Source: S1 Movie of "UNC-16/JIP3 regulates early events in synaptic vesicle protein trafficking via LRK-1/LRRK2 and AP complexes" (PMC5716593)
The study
The authors use living C. elegans to ask how synaptic vesicle proteins are sorted into transport carriers in the neuronal cell body and sent along the neuronal process. They compare wild type with mutants of unc-16 (JIP3), lrk-1 (LRRK2) and subunits of the AP-1 and AP-3 adaptor complexes.

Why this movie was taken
It is the wild-type reference for dual-colour imaging of a synaptic vesicle protein and a Golgi enzyme. An L4 animal, anaesthetised with levamisole, expresses GFP::RAB-3 (green, synaptic vesicle protein) and Man-II::mCherry (red, the Golgi enzyme Mannosidase-II); overlap looks yellow. The caption says the PLM neuronal process (a touch receptor neuron) is filmed. Single merged panel, spinning-disc microscope. Stated rate 3 frames per second for 3 min, but the file has 392 frames, fewer than that implies, so exact timing is unsure. No clock, labels or scale bar are visible in the frames supplied.

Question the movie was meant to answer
Where are the two markers in a wild-type PLM neuron, and does either move along the process, separately or together?

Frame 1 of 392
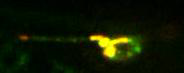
The PLM touch receptor neuron builds its synaptic vesicle proteins in the cell body and sends them along a long, thin process to distant synapses. Other work shows that these proteins pass through the Golgi, are sorted into carriers with the help of adaptor complexes such as AP-1 and AP-3, and are then drawn outward along microtubules largely by the kinesin-3 UNC-104. RAB-3, a small GTPase, attaches to membranes by a lipid anchor, so it marks synaptic vesicle carriers but also exists as a cytosolic pool. Mannosidase-II is a Golgi resident that sorting should mostly hold back. The wild-type movie asks how strictly the neuron keeps the two apart.

At the start, the cell body holds most of both proteins in large, connected Golgi-like compartments beside a dim area, probably the nucleus, and one arm reaches into the base of the process. The signal there is near saturation, so overlap shows proximity, not shared membranes. The far side of the cell body carries mainly RAB-3. Along the process RAB-3 is faint, with a few weak puncta that may be carriers, while one distal spot is rich in Mannosidase-II, so some of this enzyme already lies outside the cell body. A single frame cannot show whether it moves.

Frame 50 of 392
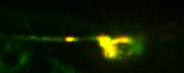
The neuron is carrying a Mannosidase-II-rich compartment back toward the cell body, so this Golgi enzyme is mobile outside the cell body even in wild type. The distal compartment barely moves for about 24 frames, then runs inward along a continuous track, covering roughly half a cell-body length in about six frames. It stalls, slips slightly outward, waits and advances again. Such run-and-pause movement suggests microtubule motors, probably dynein, perhaps opposed by a kinesin, rather than diffusion.

The compartment carries RAB-3 as well as Mannosidase-II. Its early, almost pure Mannosidase-II appearance is not a sorting state, because RAB-3 signal fades and recovers throughout the neuron over the first 25 frames. The later rise in its RAB-3 share is modest and comes as the whole compartment brightens. During fast movement RAB-3 sits slightly ahead of Mannosidase-II, as expected if the two images are taken one after the other. By the end the compartment has come up beside a nearly fixed RAB-3 punctum, which may be a paused carrier.

Meanwhile, the Golgi-like arm at the base of the process shortens toward the cell body, perhaps by retracting or tilting out of focus. No compartment is seen leaving it.

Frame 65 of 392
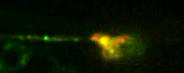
The neuron returns the Mannosidase-II-rich compartment to its cell body. The compartment advances slowly and steadily, then covers the remaining gap faster. It disappears from the process as the Golgi-like arm at its base lengthens outward and becomes richer in Mannosidase-II, so docking or fusion there is likely, though the merger itself is not resolved. The arm's regrowth argues against a lasting retraction earlier.

As the compartment clears the nearly fixed RAB-3 punctum, a second RAB-3 spot with little Mannosidase-II parts from the same place and runs outward, in the opposite direction. The compartment's RAB-3 signal falls by about a third as this happens. The compartment may have shed RAB-3 membrane, or a carrier paused beneath it may have set off. Either way, RAB-3 moves outward without much Golgi enzyme, probably pulled by UNC-104, while the fixed punctum stays behind.

The outward spot fades short of a farther RAB-3 punctum, which roughly doubles in brightness at about the same time. Another carrier may have joined it, but no contact is seen and focus may contribute. With the cell body dimmer, its arms look Mannosidase-II-rich and its middle mixed, suggesting that the two proteins are unevenly distributed there.

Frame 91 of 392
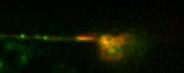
The neuron now sends a Golgi-derived tubule out of its cell body, so Mannosidase-II also travels outward in wild type. The arm at the base of the process at first changes little, then stretches into a thin, straight tubule. Its front keeps advancing while its rear thins, and by the end a dim gap separates it from the cell body. This looks like a motor, probably a kinesin, pulling membrane along microtubules until it detaches, although a fine neck could remain unseen, especially as the cell body has dimmed.

The tubule carries Mannosidase-II with substantial RAB-3 signal, consistent with incompletely sorted membrane leaving together. Its front reaches the nearly fixed proximal RAB-3 punctum, which is then no longer distinct; overlap or fusion could explain this.

Farther out, the RAB-3 punctum that had flared dims again without leaving its place, so the flare was brief and gives only weak evidence that a carrier joined it.

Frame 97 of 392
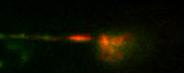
The neuron moves the Mannosidase-II-rich tubule farther out along its process, and the widening gap behind it strengthens the case that the tubule has detached from the cell body's Golgi. The tubule first almost pauses. Its front then creeps outward and speeds up over the last few frames, and the rear follows while the cell body stays in place. This directed movement of a whole, tapered compartment fits kinesin pulling on microtubules after a brief stall, perhaps while a last membrane neck thinned and broke, although that neck is not resolved.

The tubule still overlaps RAB-3 as it sets off, so the two markers appear to leave together. Its sudden shift toward Mannosidase-II at the end does not show that it shed RAB-3, because RAB-3 signal drops in the cell body and process at the same moment, as a focus or channel-balance change would cause.

Farther out, the two RAB-3 puncta hold their positions until that same change blurs them, so the tubule travels while these probable carriers stay paused.

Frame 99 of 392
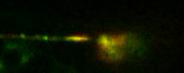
The tubule still carries RAB-3 together with Mannosidase-II, so the neuron had not stripped RAB-3 from it when it appeared almost purely Mannosidase-II-rich. RAB-3 signal returns along most of its length within two frames, and it rises in the cell body's Golgi-like arm at the same moment. Loading of new protein would not hit separate compartments simultaneously. The whole neuron also blurs briefly in between, and the Mannosidase-II image recovers its sharpness later than the RAB-3 image. A short focus loss, with the two markers imaged one after the other, explains the swing.

Co-transport remains the better reading. The small lead of RAB-3 at the outward-moving front fits that same imaging delay, so it need not mean separate membranes, although shared membrane is still not proven.

The tubule itself only creeps outward: front and rear shift slightly together, and the gap from the cell body persists. This fits a detached carrier whose motors are briefly slowed.

Farther out, the two RAB-3 puncta sharpen again in essentially the same places with little Mannosidase-II, as expected for paused carriers that lack much of the Golgi enzyme.

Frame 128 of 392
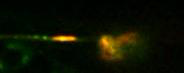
The neuron carries the detached tubule farther out in two short outward steps separated by a long pause. The tubule advances early, stays nearly fixed with only small back-and-forth shifts, then moves out again at the end. It keeps almost the same length while its gap from the cell body widens, so it travels as one coherent compartment. Motors that briefly stall or oppose one another would explain the stop-and-go. Only a faint RAB-3 trace lies behind it, with no clear Mannosidase-II bridge, which strengthens the case for detachment.

Mannosidase-II and RAB-3 remain together along the tubule through both steps, supporting co-transport. Its early brightening is shared with the Golgi, so it need not mean added cargo.

The tubule's front closes on a nearly stationary RAB-3 punctum without displacing it. Farther out, one punctum fades while a nearer, initially faint one strengthens; exchange between them is not shown. In the cell body, the Golgi-like arm opposite the process gradually appears longer, through either remodelling or focus.

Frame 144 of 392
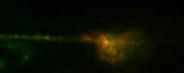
The neuron reverses the tubule and brings it back to the cell body, so the earlier outward trip did not export this Golgi membrane for good. The tubule moves inward without a complete stop and somewhat faster near the end, keeping nearly the same length until it reaches the Golgi-like arm. Dynein taking over from a kinesin is the likely cause. Recoil of an unseen membrane neck fits less well, because it should slow as tension falls.

Mannosidase-II and RAB-3 stay together for most of the return, so the tubule appears to carry both proteins in either direction. The RAB-3 punctum that its front had approached stays where it was as the tubule withdraws, so their closeness did not produce a lasting attachment. The more proximal RAB-3 punctum that the tubule had overrun is not distinct once the tubule has passed; it may have been carried along, or blur may hide it.

At the cell body the tubule's inner end meets the Golgi and its visible length shortens, suggesting docking or fusion. The final dimming and apparent loss of RAB-3 coincide with blurring of the whole neuron, so neither membrane mixing nor cargo loss is established.

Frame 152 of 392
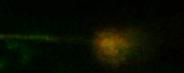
The neuron completes the tubule's return, drawing it into the Golgi at the base of the process. The tubule shortens against the Golgi-like arm until only a stub continuous with the cell body remains. Most of this happens while the bright Golgi junction is still sharp, so real inward movement, probably dynein-driven, explains it better than loss of focus. The stub then disappears as the whole neuron blurs, leaving that last step, and whether the membranes fused, unresolved.

RAB-3 signal reappears on the shrinking tubule just after seeming lost, so that loss was probably optical and both proteins came home together. The brief surge of Mannosidase-II signal in the Golgi reverses almost at once, too fast to show sorting or delivery of enzyme.

Along the process, a row of RAB-3 puncta stays in place with little Mannosidase-II before blurring. These probable carriers remain outside while the mixed Golgi membrane is retrieved, which suggests that the neuron handles the two populations differently.

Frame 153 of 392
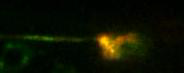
The neuron's cell body comes partly back into focus, and its Golgi-like arm at the base of the process ends in a compact, bright knob with no stub visible beyond it. Most of the tubule has therefore been taken back, but the image is still soft, so a short or off-plane extension could be missed. The knob carries strong Mannosidase-II and RAB-3 signal and shows no boundary where the tubule came in. That fits fusion, but tight docking would look the same at this resolution, and the brightening comes from refocusing, so it is not evidence of delivered cargo.

The Golgi again looks like two joined arms, although blur could bridge a gap between them. The one opposite the process is richer in Mannosidase-II, and mainly RAB-3 lies beyond them, so the uneven distribution seen earlier has outlasted the tubule's round trip.

Along the process, RAB-3 still dominates a stretch well away from the cell body. Only faint mixed signal lies closer in, so RAB-3-rich carriers probably stayed out while the Golgi membrane was retrieved.

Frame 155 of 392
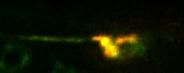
The neuron has a short Golgi extension at the base of its process. It shows up as a thin, Mannosidase-II-rich stub continuous with the bright knob, in the same step that the whole cell body snaps into sharp focus. It could be the last of the retrieved tubule or the arm that already lay at the base of the process at the start of the movie, seen only when this plane is in focus. Fresh outgrowth within one frame is possible, but persistence is simpler. The tubule's earlier shortening was seen before the strongest blur and still stands.

Sharper focus also shows a dim cleft between the two Golgi arms, so their apparent joining was at least partly blur, though a thin bridge could remain. RAB-3 without much Mannosidase-II fills the cell body beside the far arm, perhaps as a cytosolic or post-Golgi pool.

Along the process, RAB-3 dominates a stretch separated from the stub by a dim gap, with no Mannosidase-II-rich compartment seen leaving.

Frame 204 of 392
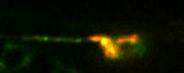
The neuron repeatedly extends and withdraws the Golgi arm at the base of its process without releasing a carrier. The short stub first holds still, then lengthens outward, draws back almost to its starting length and extends partway again, while the bright knob at its base stays put. Opposing kinesin and dynein pulls, with an intact membrane neck as a tether, would probably produce this; the earlier tubule may have broken free only when such a neck gave way.

At first full extension the arm briefly holds a bead rich in both RAB-3 and Mannosidase-II, which suggests membrane bulging or gathering locally, but no bead is seen to exit. The tip nears a RAB-3 punctum, which then stays almost fixed as the arm retreats.

RAB-3 carriers move while the Golgi arm remains tethered. A RAB-3 spot appears midway along this stretch, runs inward, pauses for about ten frames, then runs inward again and reaches the fixed proximal punctum, which brightens. A dynein-driven carrier joining a paused one would explain this, though overlap would look the same.

The far Golgi arm slides away from the knob and later returns, so the two are not rigidly joined. The late drop in RAB-3 relative to Mannosidase-II affects both arms, so it does not demonstrate sorting.

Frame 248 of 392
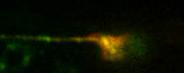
The neuron slowly extends the Golgi arm at the base of its process, and as the arm's tip reaches the long-fixed proximal RAB-3 punctum, that punctum leaves and runs outward. It travels about half a cell-body length in roughly 12 frames and fades near the farther RAB-3 cluster, with no more Mannosidase-II signal than stationary RAB-3 puncta show. This is clear outward transport of RAB-3 apart from the bulk of the Golgi enzyme, probably by UNC-104. The arm's arrival may have freed a paused carrier, or the timing may be chance.

Mixed signal then takes the punctum's old place as the arm thins into a strand reaching that spot. A motor pulling a tethered tubule, probably a kinesin, fits this, but no gap opens, so no Golgi carrier is released here.

Farther out, one RAB-3 punctum separates from the cluster and moves a short way inward, so RAB-3 carriers travel in both directions.

Meanwhile the far Golgi arm draws inward until the cleft beside the knob is no longer resolved. Much of this happens while the knob is still sharp, so compaction or tilting is likelier than blur alone; fusion is not shown. Diffuse RAB-3 stays behind where the far arm had been, which favours a cytosolic or separate post-Golgi pool.

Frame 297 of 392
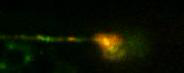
The neuron releases another Golgi-derived carrier into its process. For the first few frames the strand from the near arm is still continuous; then a dim gap opens within about two frames and widens quickly. A Mannosidase-II-rich compartment with some RAB-3 moves on outward for a few frames and then stays nearly fixed, while the arm draws back toward the knob. The opposite movement of the two ends fits a stretched neck that snaps, with a kinesin pulling outward and recoil or dynein drawing the arm home. Faint RAB-3 signal remains in the gap on the carrier's cell-body side.

Smaller mixed spots then appear at the stalled carrier's outer edge and travel outward, one about 15 frames after release and a second about 10 frames later. The second continues to the RAB-3 puncta farther out. Both carry more Mannosidase-II than stationary RAB-3 puncta do. The carrier's Mannosidase-II signal falls by about a fifth as the first spot departs, so the carrier probably splits, although small carriers passing it from behind would look similar and a brief blur separates the two events.

The far arm reappears well away from the knob, lingers, then slides back and merges optically with it, so its earlier compaction was reversible. Farther out, one RAB-3-dominated punctum shifts outward from its neighbour.

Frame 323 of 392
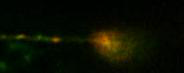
The neuron sends the newly released carrier farther out along its process. The carrier first stays nearly fixed, then makes one outward run, slows and stops beside the inner of two RAB-3 puncta. The near Golgi arm does not follow and the gap widens, with only faint RAB-3-dominated signal left between them. A kinesin engaging after a stall would explain this burst better than diffusion.

The small mixed spot that had travelled outward from the carrier's outer edge runs ahead of it. It goes past the two RAB-3 puncta in a rapid step of about three frames, pauses, steps outward again and then slips slightly back. It remains relatively rich in Mannosidase-II, so the neuron now has two Golgi-enzyme-bearing compartments in the process that move independently, while the two RAB-3 puncta hold still.

The carrier's RAB-3 share rises before and during its run, then falls. The outer spot does not follow the same pattern, so a uniform channel shift is not enough; uneven focus or partial overlap remain possible, and loading or loss of RAB-3 is unproven.

The final spreading of the cell body's Golgi signal is probably defocus, since the carrier stays comparatively sharp.

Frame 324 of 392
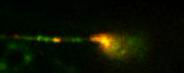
The neuron holds its released carrier still beside the inner RAB-3 puncta, while the Golgi at the base of the process reappears as a compact knob with a short, Mannosidase-II-rich arm pointing outward. So sudden a sharpening of the cell body is refocusing, which confirms that the earlier spreading was defocus and not Golgi dispersal. The arm still ends well short of the carrier, so the carrier remains detached and its motors are probably stalled again after the run.

In the gap, a pair of faint RAB-3 puncta with little Mannosidase-II is now clearer. They are probably carriers that were there all along, since weak RAB-3 signal already lay there, and they do not form a visible Golgi bridge.

The mixed outer spot fades to a faint trace slightly farther out. It may have moved outward, but loss of focus in the distal process as the cell body sharpens could explain this equally well. The far Golgi arm is not distinct, so its position remains uncertain.

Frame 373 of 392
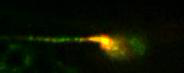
The neuron reverses its second released carrier and brings it back to the Golgi, as it did the earlier tubule. The carrier first slips inward, turns and moves outward past the inner RAB-3 signal, then pauses for about 12 frames. It then runs inward along one continuous track, covering nearly a cell-body length in about 12 frames, passes several RAB-3 puncta without displacing them, and disappears at the tip of the near arm. This is strong evidence for fast retrograde transport, probably by dynein. Docking or fusion is likely but not resolved.

The near arm keeps its length as the carrier arrives and lengthens outward only a few frames later, so the lengthening is better read as a fresh extension than as the carrier's arrival. The knob stays in place.

Other compartments move too. Early on, RAB-3-dominated spots leave the outer puncta and run farther out, with no more Mannosidase-II than stationary puncta show. Later a faint mixed spot from far along the process travels inward and fades among the RAB-3 puncta, after which a weak mixed spot moves outward from there. Many RAB-3-dominated puncta still form a nearly stationary row. Retrieval may help the neuron recover Golgi enzyme while leaving RAB-3 carriers in the process.

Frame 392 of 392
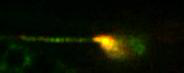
The neuron extends its near Golgi arm once more, then withdraws it without visibly releasing a Mannosidase-II-rich carrier, while a RAB-3 carrier does travel outward. The arm and the thin mixed strand at its tip lengthen over the first part of the interval. The arm then pulls back quickly, within about four frames, followed by a slower shortening to a stub, while the knob stays in place and sharp, so this is real retraction. Dynein or recoil of a tethered tubule could drive it. The gap left behind holds only faint, mainly RAB-3 signal, as expected if the mixed membrane went home.

A RAB-3-dominated spot runs outward from just beyond the arm's tip, crosses the central RAB-3 puncta and fades among those beyond. It shows no more Mannosidase-II than stationary RAB-3 puncta, so RAB-3 can travel apart from most of the Golgi enzyme while the mixed arm stays tethered. Most central puncta barely move.

Farther out, a weak mixed spot creeps outward, ending with a faint Mannosidase-II-rich edge. Some enzyme therefore probably remains in the process.

Over the whole movie, wild-type Mannosidase-II sits mainly in the Golgi but makes excursions in both directions, often with RAB-3. RAB-3 also moves in spots with little of it, although many RAB-3 puncta stay still.

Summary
The PLM neuron makes synaptic vesicle proteins in its cell body, passes them through the Golgi and sends them out on microtubule motors. Times assume 3 frames per second; spread over 3 min, they would be about 1.4 times longer. At the start, Mannosidase-II and RAB-3 overlap in the Golgi, while one Mannosidase-II-rich compartment lies far along the process. It returns to the cell body in runs and pauses by about 21 s. The neuron then stretches the Golgi arm at the base of the process into a tubule, which separates by about 30-32 s, moves outward in steps, and is back at the Golgi by about 47-50 s. From 52 to 84 s the arm extends and retracts without releasing a Golgi carrier. At about 85 s its stretched strand breaks and frees a second carrier, which appears to give off smaller mixed spots that move outward. The carrier itself moves outward, then runs back to the Golgi by about 120 s. The arm extends once more and ends as a stub. RAB-3-dominated spots also make runs in both directions, while many RAB-3 puncta barely move. Kinesin and dynein pulling in opposite directions would explain this, but neither was imaged.

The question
The movie largely answers the question for this cell. Mannosidase-II is concentrated in the cell body's Golgi, where RAB-3 overlaps it, but Mannosidase-II-rich compartments also enter the process (frames 1, 91-128, 255-358). RAB-3 additionally occupies the far cell body and puncta along the process with little Mannosidase-II (frames 153, 392). Compartments with both signals move outward and back (frames 96-144, 307-358), so the markers travel together; the small lead of RAB-3 during movement reverses with direction, as expected if the two images are taken one after the other. RAB-3 also moves separately from most of the Golgi enzyme, outward (frames 60-64, 231-243, 373-382) and inward (frames 177-193). Weak Mannosidase-II signal on such spots cannot be excluded, because even stationary RAB-3 puncta show some signal in that channel. Saturation and focus swings leave shared membrane unproven. Other wild-type work finds that synaptic vesicle carriers largely exclude Golgi enzymes [PMC11081264], so the mixed carriers here may be a minority or favoured by the overexpressed markers. One cell cannot show how often they occur.

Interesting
1. The neuron returns Golgi-derived carriers after short outward trips. Retrieval could limit enzyme loss. All three returns are now traced along nearly continuous paths to the Golgi (frames 25-62, 128-147, 347-359), though fusion is not resolved. In the companion unc-16 movie, several compartments with both markers already lie along the process at the start and remain there, which fits poor sorting, poor retrieval or both. Photoconverting the Golgi enzyme and tracking it with dynein reduced would test whether the same membrane comes home and what pulls it.

2. The Golgi arm often extends and retracts without shedding a carrier, so scission may limit release more than pulling does. Extension and retraction are clear (frames 155-204, 364-392), and once a strand breaks (frames 254-256) its two ends part quickly; the tension is inferred. Faster single-channel imaging with a membrane marker, plus kinesin or scission-factor mutants, would test this.

3. Long-fixed RAB-3 puncta may start moving when Golgi membrane meets them: RAB-3 spots set off outward just as a mixed compartment clears one (frames 60-64) and as the arm's tip reaches one (frames 231-243). Contact could free or reload a paused carrier, but two cases may be coincidence, and other puncta stay put when passed. Bleaching or photoconverting single puncta, with UNC-104, microtubule ends and a transmembrane vesicle protein co-imaged, would separate release of paused carriers from exchange of RAB-3. Repeating without levamisole would check for an anaesthetic effect.

